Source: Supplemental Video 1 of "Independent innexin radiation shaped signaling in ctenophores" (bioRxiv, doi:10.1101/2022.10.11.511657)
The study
The authors catalogue innexin genes in four ctenophore species, map their expression in Mnemiopsis leidyi, and record electrical currents from isolated M. leidyi muscle cells to look for hemichannel activity.

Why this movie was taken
It is part of the functional characterisation of the cells used for recording. Muscle cells were dissociated from the lobes of adult animals, plated in artificial sea water and viewed on an inverted microscope at room temperature. Smooth muscle cells are elongated with numerous processes. This cell was filmed during electrophysiological recording with a glass patch electrode, and glutamate was applied repeatedly. It is a single transmitted-light greyscale view with no fluorescent marker; no genetic modification is mentioned. Frames were sampled at 4 Hz and the video plays at 50 fps; many frames in the file are repeats, so real elapsed time is uncertain. No clock, scale bar or mark of glutamate application is described.

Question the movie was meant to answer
What, if anything, does an isolated muscle cell do when glutamate is applied repeatedly?

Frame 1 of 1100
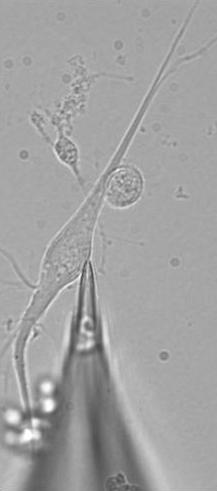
This isolated smooth muscle cell from a *Mnemiopsis* lobe appears relaxed and extended. Its granular central swelling, which probably holds the nucleus, tapers into two long arms, one of which forks far from the body, and thin side processes leave the other end. The arms are smooth, without the folding or thickening expected of a contracted fibre. The other arm runs into a cluster of refractile globules that may tether it, so its end cannot be judged.

In the animal, such fibres run through the mesoglea, and shortening them bends and moves the lobes. Work on ctenophore muscle shows voltage-gated calcium and potassium currents; calcium entry presumably drives actin–myosin shortening. Ctenophore genomes encode many ionotropic glutamate receptors, making glutamate a candidate neuromuscular transmitter. Dissociation has removed nerve input and most, if not all, coupling through innexin gap junctions, so a response locked to glutamate would point to receptors on this cell.

The patch pipette touches the flank of the cell body, whose outline is intact, though an image cannot show seal quality or membrane voltage. The rounded cell against the upper arm and the small process-bearing cell nearby are of uncertain type. This frame provides the resting shape; no response can be judged yet.

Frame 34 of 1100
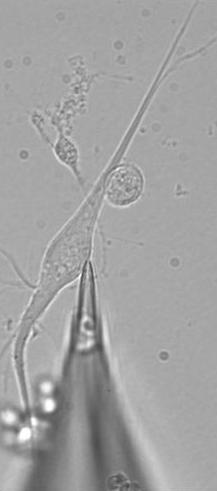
The muscle cell stays relaxed: both arms, the fork and the central swelling keep their length and outline, and the swelling stays against the pipette tip without being pulled away or bulging. Actin and myosin are therefore not visibly shortening the fibre, and simply having the pipette in place is not making it contract during this stretch. With no mark of glutamate application, this could be a baseline before the drug or a delay in the response, so it does not show that the cell is insensitive. Small changes in current or voltage would also go unseen.

The only clear movement is outside the cell: the refractile globules around the lower arm shift slightly against each other while the arm itself holds still. They are probably loose material stirred by the bath, which weakens my suggestion that they tether the arm; the arm may continue faintly beyond them.

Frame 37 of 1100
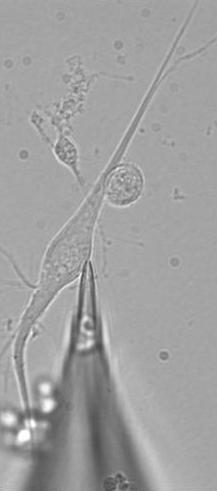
The bath, and not the muscle cell, makes the first sudden move. Within these three frames the refractile globules shuffle abruptly, a free particle well away from the fibre jumps several times farther than usual, and the loose debris beside the small neighbouring cell is nudged. The muscle's arms, fork and swelling hold their places and the membrane at the pipette tip is neither pulled nor puckered, so no visible actin-myosin shortening accompanies the jolt.

A brief jolt that moves everything loose but leaves attached structures in place is what a pulse of solution would do. It could be a glutamate delivery reaching the cell, but a bump or a switch of bath flow would look the same, and nothing in the picture marks the drug. The interval ends with the jolt, so the fibre has had almost no time to answer. If receptors on this cell depolarise it, spikes and calcium entry would have to come before any shortening, and neither would be visible here.

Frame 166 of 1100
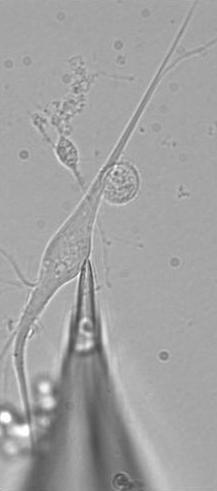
The muscle cell contracts. At about frame 47 both arms are drawn toward the body at once: the fork and the rounded cell lying on the upper arm step toward the swelling by up to a tenth of that cell's diameter, while the bowed lower arm straightens toward the pipette and inches up. A smaller pull follows near 61 and another clear one near 83. Each takes only a few frames. The small neighbouring cell's debris and the pipette do not jump, so fluid or stage motion is unlikely. Actin-myosin shortening along the whole fibre fits best, probably after spikes and calcium entry. Shortening is slight, perhaps because the ends adhere to the dish.

After the last twitch the cell relaxes slowly, for the remaining 80 or so frames: the lower arm bows out again and the fork moves back outward. Fast shortening and slow re-lengthening is typical of a smooth-muscle twitch.

The first twitch comes about 12 frames after the jolt of the loose material. That order would suit a glutamate pulse, but one pairing cannot establish cause.

The globules leave the lower arm, exposing a smooth taper beyond them, so they are not its anchor.

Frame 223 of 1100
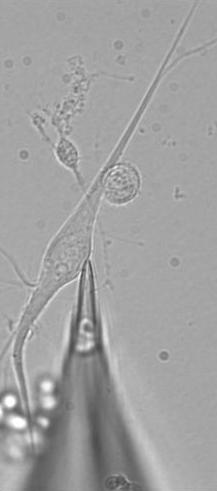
The muscle cell is quiet and still lengthening slowly after its earlier twitches. The lower arm continues to bow away from the pipette and the fork creeps outward along the upper arm, without any abrupt step, so the contractile machinery is letting go and the elastic, attached fibre is returning toward its extended shape. No twitch occurs in this interval.

At about frame 213 the bath jolts again: the globules are thrown into a new arrangement, the free particle shifts, and the debris beside the small neighbour is nudged the same way as in the first jolt. The rounded cell's granules change pattern then too, so that change is probably flow turning or tilting the cell, not internal activity. The fibre hardly moves, showing that a jolt of this strength does not mimic a twitch.

If the jolts are glutamate pulses, this one has produced no contraction in the ten or so frames that follow, whereas the first was followed by one in about twelve. The interval is too short to call it a failure.

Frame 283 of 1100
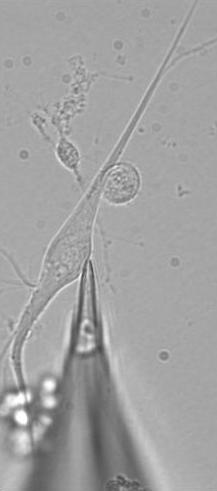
The muscle cell keeps relaxing. With no new twitch, the lower arm bows a little farther from the pipette and the fork moves farther out along the upper arm, both gradually. This is the far end of the recovery from the earlier twitches, and the lower arm is now more strongly bowed than when the movie began. Slow detachment of actin-myosin and elastic recoil of the arms would give this shape. The long calm also shows that the pipette and ordinary bath drift do not by themselves make the arms step inward.

The second jolt of the bath is now some 70 frames old and no contraction has followed it. If it delivered glutamate, the cell has either not responded mechanically or is slow to do so. Spikes without shortening are possible: in other isolated Mnemiopsis muscle cells, single action potentials pass without contraction and bursts are needed to raise calcium enough (PMC13749725).

Globules creep onto the lower arm's path and hide part of it, yet the arm continues beyond them on the same course, so this is overlap and not pinching.

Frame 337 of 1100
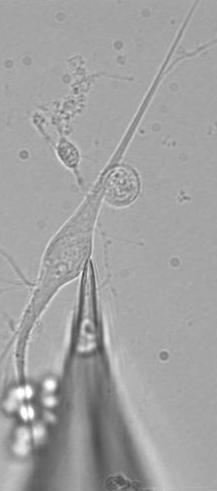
The muscle cell contracts again after the long calm. At about frame 295 both ends are pulled in together within a few frames: the fork and the rounded cell riding on the upper arm step toward the body, and the strongly bowed lower arm snaps straighter toward the pipette by about a quarter of its own width. The flank of the swelling opposite the pipette shifts slightly outward while the membrane stays at the glass. The small neighbour and its debris stay still, so a rush of fluid does not explain it. Actin-myosin shortening of the whole fibre is much the likelier cause, presumably driven by calcium.

The cell does not relax fully. A weaker pull follows at about 319, seen mainly in the lower arm, which straightens further and holds. Summed twitches of this kind could leave tension in the fibre.

The first contraction comes some 80 frames after the last bath jolt, much later than the twelve or so frames seen the first time. It could be a late response or spontaneous firing.

The globules flank the lower arm without holding it.

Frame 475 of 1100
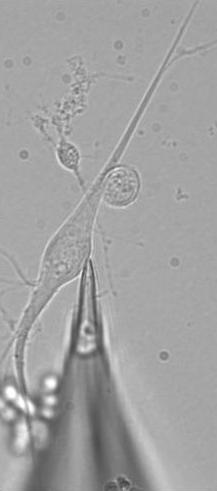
The muscle cell keeps twitching and then relaxes. A weak pull near frame 341, mostly in the lower arm, is followed by a clear contraction near 381: the fork and the rounded cell step toward the body while the lower arm straightens toward the pipette. Over the next hundred or so frames the fibre re-lengthens, the lower arm bowing out and the fork sliding outward, so the position at the end reflects recovery from real contractions and not aimless sway.

The bath jolts again at about 391 to 393, with the image briefly soft and the loose material nudged in the same direction. This comes about 178 frames after the second jolt, the same spacing as between the first two. Such regularity suggests a timed solution pulse, probably the repeated glutamate. The clear contraction at 381 came just before it, so that twitch cannot be an answer to this pulse; only faint lower-arm movements, near 403 and 417, follow closely.

Fine processes beside the pipette also change course. The small neighbour's process appears to reach the muscle's edge, but overlap does not show a junction.

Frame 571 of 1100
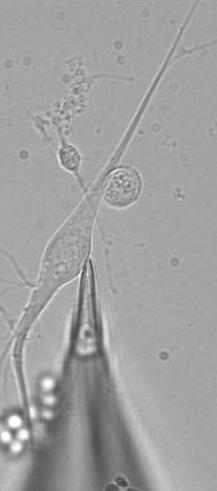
The muscle cell gives one further twitch in an otherwise slow recovery. At about frame 511 the lower arm steps toward the pipette and slightly up while the fork and the rounded cell step toward the body, all within a few frames. Before and after this the lower arm drifts gradually outward, so its motion is a sawtooth of fast shortening and slow re-lengthening, which passive swaying would not give. The pull is weaker than those seen before, and the lower arm recovers its earlier bow within about 30 frames.

This twitch comes nearly 120 frames after the last bath jolt, so it is not tightly tied to it; spontaneous spiking or a lingering drug effect are both possible.

The interval closes with another jolt at about 571, again roughly 178 frames after the previous one, strengthening the idea of a timed pulse. A tiny bump on the thin upper arm beyond the fork becomes visible, perhaps a varicosity. The globules on the outer side gather into a foursome. The small neighbour's process overlaps the muscle's edge a little more.

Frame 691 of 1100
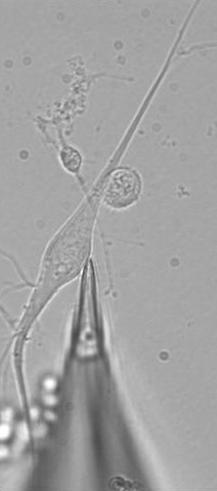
The muscle cell contracts twice. At about frames 601 and 663 the rounded cell and the fork on the upper arm step toward the body as the lower arm steps toward the pipette, each time within a few frames and without a matching jump in the small neighbour or its debris. After each, the lower arm slides back outward over some tens of frames. By the end it lies almost where it started, so comparing only first and last positions would hide both contractions. Actin-myosin shortening is the best explanation, since flow would carry the two ends the same way and here they converge.

The first of these comes about 30 frames after the jolt that opens the interval and the second about 90 frames after. If that jolt is a glutamate pulse, the cell may be answering with more than one twitch, but the delays remain variable.

The side branch now leaves the upper arm at a flatter, more kinked angle, as if slack gathers there when the main arm shortens. The bump beyond the fork persists, so a varicosity is likelier than a focus effect. The globule foursome tumbles out of focus without moving the arm.

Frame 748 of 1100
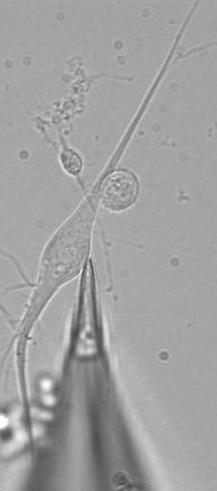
The muscle cell twitches again, at about frame 711 and more weakly at about 735. Each time the rounded cell and the fork step toward the body and the lower arm steps toward the pipette. The second pull arrives before the first has relaxed, so the displacements add and the fibre ends the interval shorter and straighter than it began. Summation of this kind is expected when calcium from a second burst of spikes meets muscle that is still partly active, though calcium is not seen here. The swelling hardly changes in width, so the shortening is spread along thin arms and not gathered in the body.

These twitches come about 140 and 165 frames after the last bath jolt. Activity so long after a presumed pulse argues against a simple one-pulse, one-twitch rule and leaves spontaneous firing open.

The globules beside the pipette change their arrangement late in the interval without bending the arm. The rounded cell has moved nearer the swelling, as expected if it adheres to an arm that is being drawn in.

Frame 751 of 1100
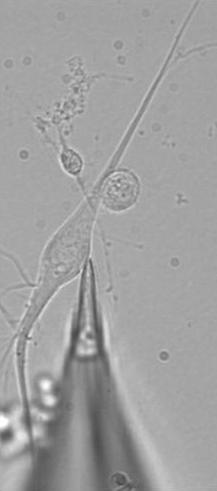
The bath jolts again, and the muscle cell does not contract in these three frames. The globules are displaced, the free particle jumps, the small neighbouring cell is nudged toward the muscle and its debris is pushed sideways, while both arms, the fork and the swelling hold their positions. The muscle must therefore be attached well enough for a pulse of fluid to leave it in place, which makes its abrupt inward steps harder to blame on flow.

This jolt again falls about 178 frames after the last one. It is probably the next timed delivery of solution, and glutamate would be the natural content, though the frames do not show what was delivered. The interval ends too soon for shortening to be expected: the quickest clear twitch after an earlier jolt took about twelve frames.

The rounded cell's outline softens briefly, a focus change caused by the disturbance and not a change in the cell.

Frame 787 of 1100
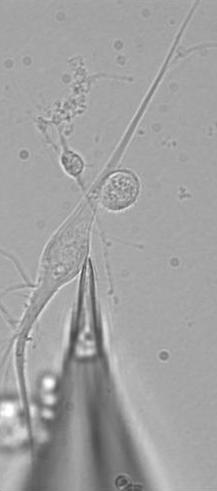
The muscle cell is quiet between twitches. The lower arm slips slightly back outward and the fork holds, with no abrupt inward step, so the fibre is only partly releasing the shortening left by its latest pulls. Incomplete relaxation could reflect lasting low calcium tone, slow detachment of actin-myosin, or arms that have re-adhered in a new position. No contraction follows the recent bath jolt in these first 35 or so frames; an electrical response without shortening would not show.

Inside the swelling, the granular texture looks more even while one rounded inclusion at its lower end stays distinct. With the cell's edge unchanged, slow movement of contents or a small focus shift fits better than contraction.

The small neighbouring cell comes noticeably closer, its body sliding toward the muscle while its debris stays behind, so it may be reeling itself in along the process that overlaps the fibre. The globules outside the lower arm rearrange and those beside the pipette settle into a column without bending the arm.

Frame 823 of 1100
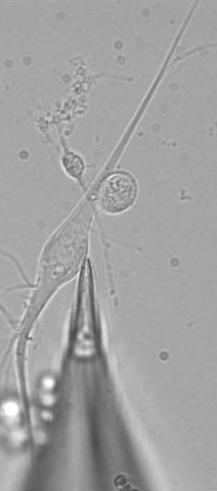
The muscle cell contracts clearly at about frame 815. The rounded cell and the fork step toward the body, the small inclusions where the upper arm meets the swelling move with them, and the lower arm straightens toward the pipette. Both ends converge within a few frames while the small neighbour's debris is still, so this is fibre shortening and not drift. The pull is among the stronger ones.

The lower arm then begins to slip back while the upper arm stays partly drawn in. From about 821 a different motion starts: the debris and a free clump shift along with the rounded cell and upper arm. That shared sideways motion is fluid or mechanical disturbance and should be kept apart from the twitch that came just before it.

The contraction comes about 66 frames after the last bath jolt. Across the movie so far, a twitch has followed every jolt sooner or later, but the delay ranges from about 12 frames to more than 80, which is loose for a direct receptor response.

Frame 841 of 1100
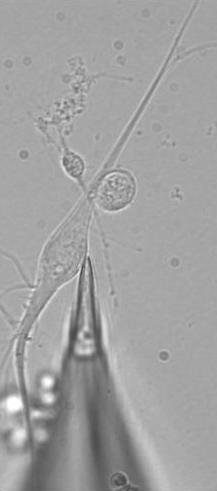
The muscle cell is pushed about, and this movement is not a contraction. The pipette moves along its own axis and back, while the upper arm, the rounded cell, the small neighbour's debris and the globules all swing sideways and then largely return. These are the largest displacements yet, but the parts move together with the pipette and loose material instead of converging on the body, so an external disturbance, such as adjustment of the pipette or strong flow, is the cause. The lower arm, less free to swing, is displaced only a little.

The cell survives it: the membrane is still against the glass and both arms remain continuous. Stretching of the membrane at the tip could itself open channels or disturb the recording, but no twitch is visible in this interval. The rounded cell ends slightly back up along the arm, which may reflect the push as much as relaxation after the contraction near 815.

This disturbance does not fit the regular spacing of the earlier jolts, so it is probably not one of the timed pulses.

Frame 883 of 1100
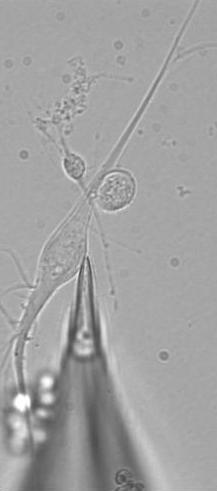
The muscle cell re-lengthens gently and does not twitch here. The lower arm eases outward and the fork creeps out along the upper arm, while the rounded cell holds its place, so the shortening from the contraction near frame 815 is only partly undone. That fits slow, incomplete relaxation.

The pipette now drifts steadily toward the fibre's outer side and the touching flank of the swelling goes with it. A single fibre is unlikely to move rigid glass, so the pipette is carrying attached membrane, a slow change to keep apart from contraction.

The brightest globule creeps from the outer side of the lower arm onto its path and hides a short stretch. The arm emerges beyond it on nearly the same course, so this is overlap at another depth, not a contraction knot or local swelling of the fibre. The free clump drifts back away from the muscle, settling after the disturbance. Without a mark of glutamate, the calm cannot be read as insensitivity.

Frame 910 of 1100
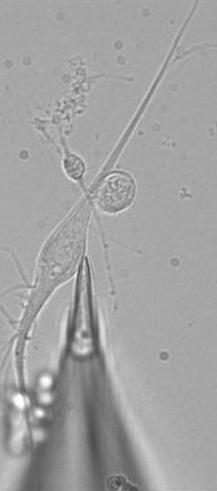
The muscle cell contracts at about frame 887. The rounded cell and the fork step toward the body and the lower arm steps toward the pipette, within a few frames and with no jump in the small neighbour or its debris. The upper arm stays drawn in for the rest of the interval while the lower arm begins to slip back, so the two ends relax at different rates, perhaps because they are held differently to the dish. The rounded cell's approach to the swelling is therefore the arm being pulled in, not the rounded cell settling by itself.

The pipette and the touching flank of the swelling continue to drift slowly together toward the fibre's outer side. This is smooth and lasts throughout, unlike the abrupt twitch, and fits pipette drift carrying attached membrane. It suggests adhesion but does not measure the seal.

The twitch comes nearly 140 frames after the last regular bath jolt and about 45 after the strong disturbance, so neither is an obvious trigger. The brightest globule backs off the lower arm, showing an even width beneath.

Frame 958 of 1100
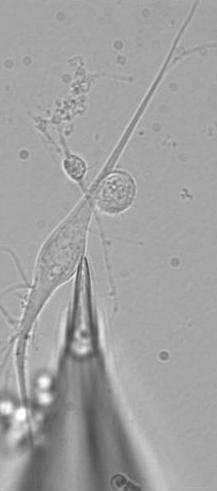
The muscle cell contracts soon after a bath jolt. At about frames 927 to 929 the image softens for an instant, the globules are thrown into a new arrangement and the free particle jumps, about 179 frames after the last regular jolt. Some nine frames later, at about 937, the fork and the rounded cell step toward the body and the lower arm steps toward the pipette, while the small neighbour's debris is still. The fork then slips back as the lower arm stays straight.

The order and the short gap resemble the first jolt and first twitch, and are what a glutamate pulse acting on receptors of this cell could produce through depolarisation and calcium entry. The other jolts were followed only after longer, scattered delays, so coincidence remains possible.

The pipette and attached flank continue to drift slightly toward the fibre's outer side. Fine processes at the lower end of the swelling look more beaded, and the side twig near it changes angle, probably because these thin processes bend as the fibre shortens or pass through focus.

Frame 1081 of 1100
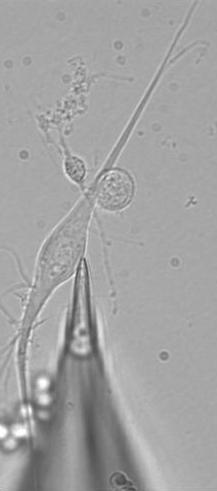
The muscle cell twitches three times and its side branch then curls. At about frame 983 the fork, rounded cell and lower arm converge on the body as before. At about 1033 the pull is strongest on the upper arm: the fork jumps inward and the arm just beyond the rounded cell becomes briefly kinked and uneven before smoothing out over the next few frames. At about 1055 the fork and lower arm step in again, but the rounded cell does not follow, so it may be slipping along the arm. Debris nearby stays still each time. The buckled arm is good evidence of active local shortening inside the fibre.

After the last twitch, the thin side branch, which had run out of view, bends over and its hooked end comes into the field by about 1069. The pulls may have freed it from the dish so that it recoiled; local contraction or flow could also do this.

The twitches are about 55, 105 and 125 frames after the last bath jolt, a run of activity and not one locked reply. Fine spikes at the swelling's lower end stand out more.

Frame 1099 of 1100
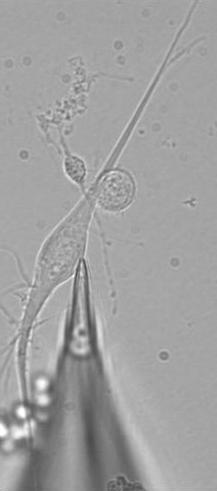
The muscle cell gives no clear twitch at the end, and the hook in its side branch opens out. The branch straightens to point up and outward and the curled end is lost from view, so it now looks like a loose, flexible process that has lost its hold on the dish. A small disturbance near frame 1085 nudges the debris beside the small neighbour and the lower arm a little; it is weaker than the regular jolts and comes earlier than their spacing predicts. Flow may have turned the branch over.

The main arms remain partly drawn in compared with the start: the lower arm is straighter and the rounded cell sits nearer the swelling. The cell has been left slightly shortened by its many small contractions, or its arms have shifted on the dish.

Across the movie, this isolated cell has contracted repeatedly, fast and by small amounts, with slow re-lengthening between. The muscle can therefore drive itself without nerves or gap-junction partners. What set off each twitch cannot be read from the image, because neither glutamate nor the current is marked.

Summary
Ctenophore muscle fibres shorten by actin-myosin, probably triggered by calcium entry, and bend the lobes. In other isolated Mnemiopsis muscle cells, single spikes pass without shortening, bursts raise calcium enough to contract, and glutamate evokes activity (PMC13749725).

This isolated cell contracts repeatedly. Fourteen clear twitches occur, near frames 47, 83, 295, 381, 511, 601, 663, 711, 815, 887, 937, 983, 1033 and 1055, with weaker ones near 61, 319, 341 and 735. In nearly all, the fork and the rounded cell on the upper arm step toward the body while the bowed lower arm straightens, within a few frames; near 1055 the rounded cell did not follow. Shifts are small, at most about a tenth of the rounded cell's diameter. Nearby debris does not jump with them. The fibre then re-lengthens over tens to about two hundred frames. Near 1033 the upper arm briefly kinks. The swelling hardly widens.

Separate brief jolts of the loose material come near 35, 213, 392, 571, 749 and 928, about 179 frames apart, and leave the fibre in place. A stronger disturbance near 821 to 843 moves the pipette and swings the upper arm; it is not a contraction. Real durations are uncertain, so I give frame numbers only.

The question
The cell does contract, many times, though weakly. The evenly spaced jolts are probably the repeated solution pulses, but nothing labels them as glutamate. If they are, every pulse is eventually followed by a clear twitch, after about 12, 82, 119, 30, 66 and 9 frames. The scatter is wide, and twitches are no more frequent in the 90 frames after a jolt (8 of 18) than chance timing would give (about 9). The twitch near 381 even comes just before a jolt. The movie alone therefore shows contractile activity during repeated application but does not separate evoked from spontaneous twitches. The current trace with drug marks, and pulses of plain sea water, would decide; a slow or lasting glutamate effect could also blur the timing.

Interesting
1. The fibre does not fully recover. The lower arm ends straighter than at frame 1 and the rounded cell ends nearer the swelling. Lasting tone, or arms slipping and re-adhering, could explain this. Confidence in the shift is high, in the cause low. Calcium imaging, and relaxing the fibre afterwards, would test it.

2. The small neighbour's body moves toward the muscle between 1 and 1099, leaving its granular clump behind as its process overlaps the fibre. It could be pulling itself in, helped by flow near 749. The approach is clear; any junction is uncertain. Dye transfer and paired recordings, with innexin blockers, would test coupling.

3. The fine process beside the pipette reaches farther at 1099 than at 1. The muscle may be re-spreading protrusions after dissociation; unfolding or focus could also explain it. Confidence is low to moderate. Membrane-dye stacks with and without an actin inhibitor would test this.

4. The fork moves outward along the arm up to about 600, while stepping inward at each twitch. The branch may be zippering against the main arm by adhesion, or the apparent junction may be overlap. Confidence is low. Three-dimensional membrane imaging would help.

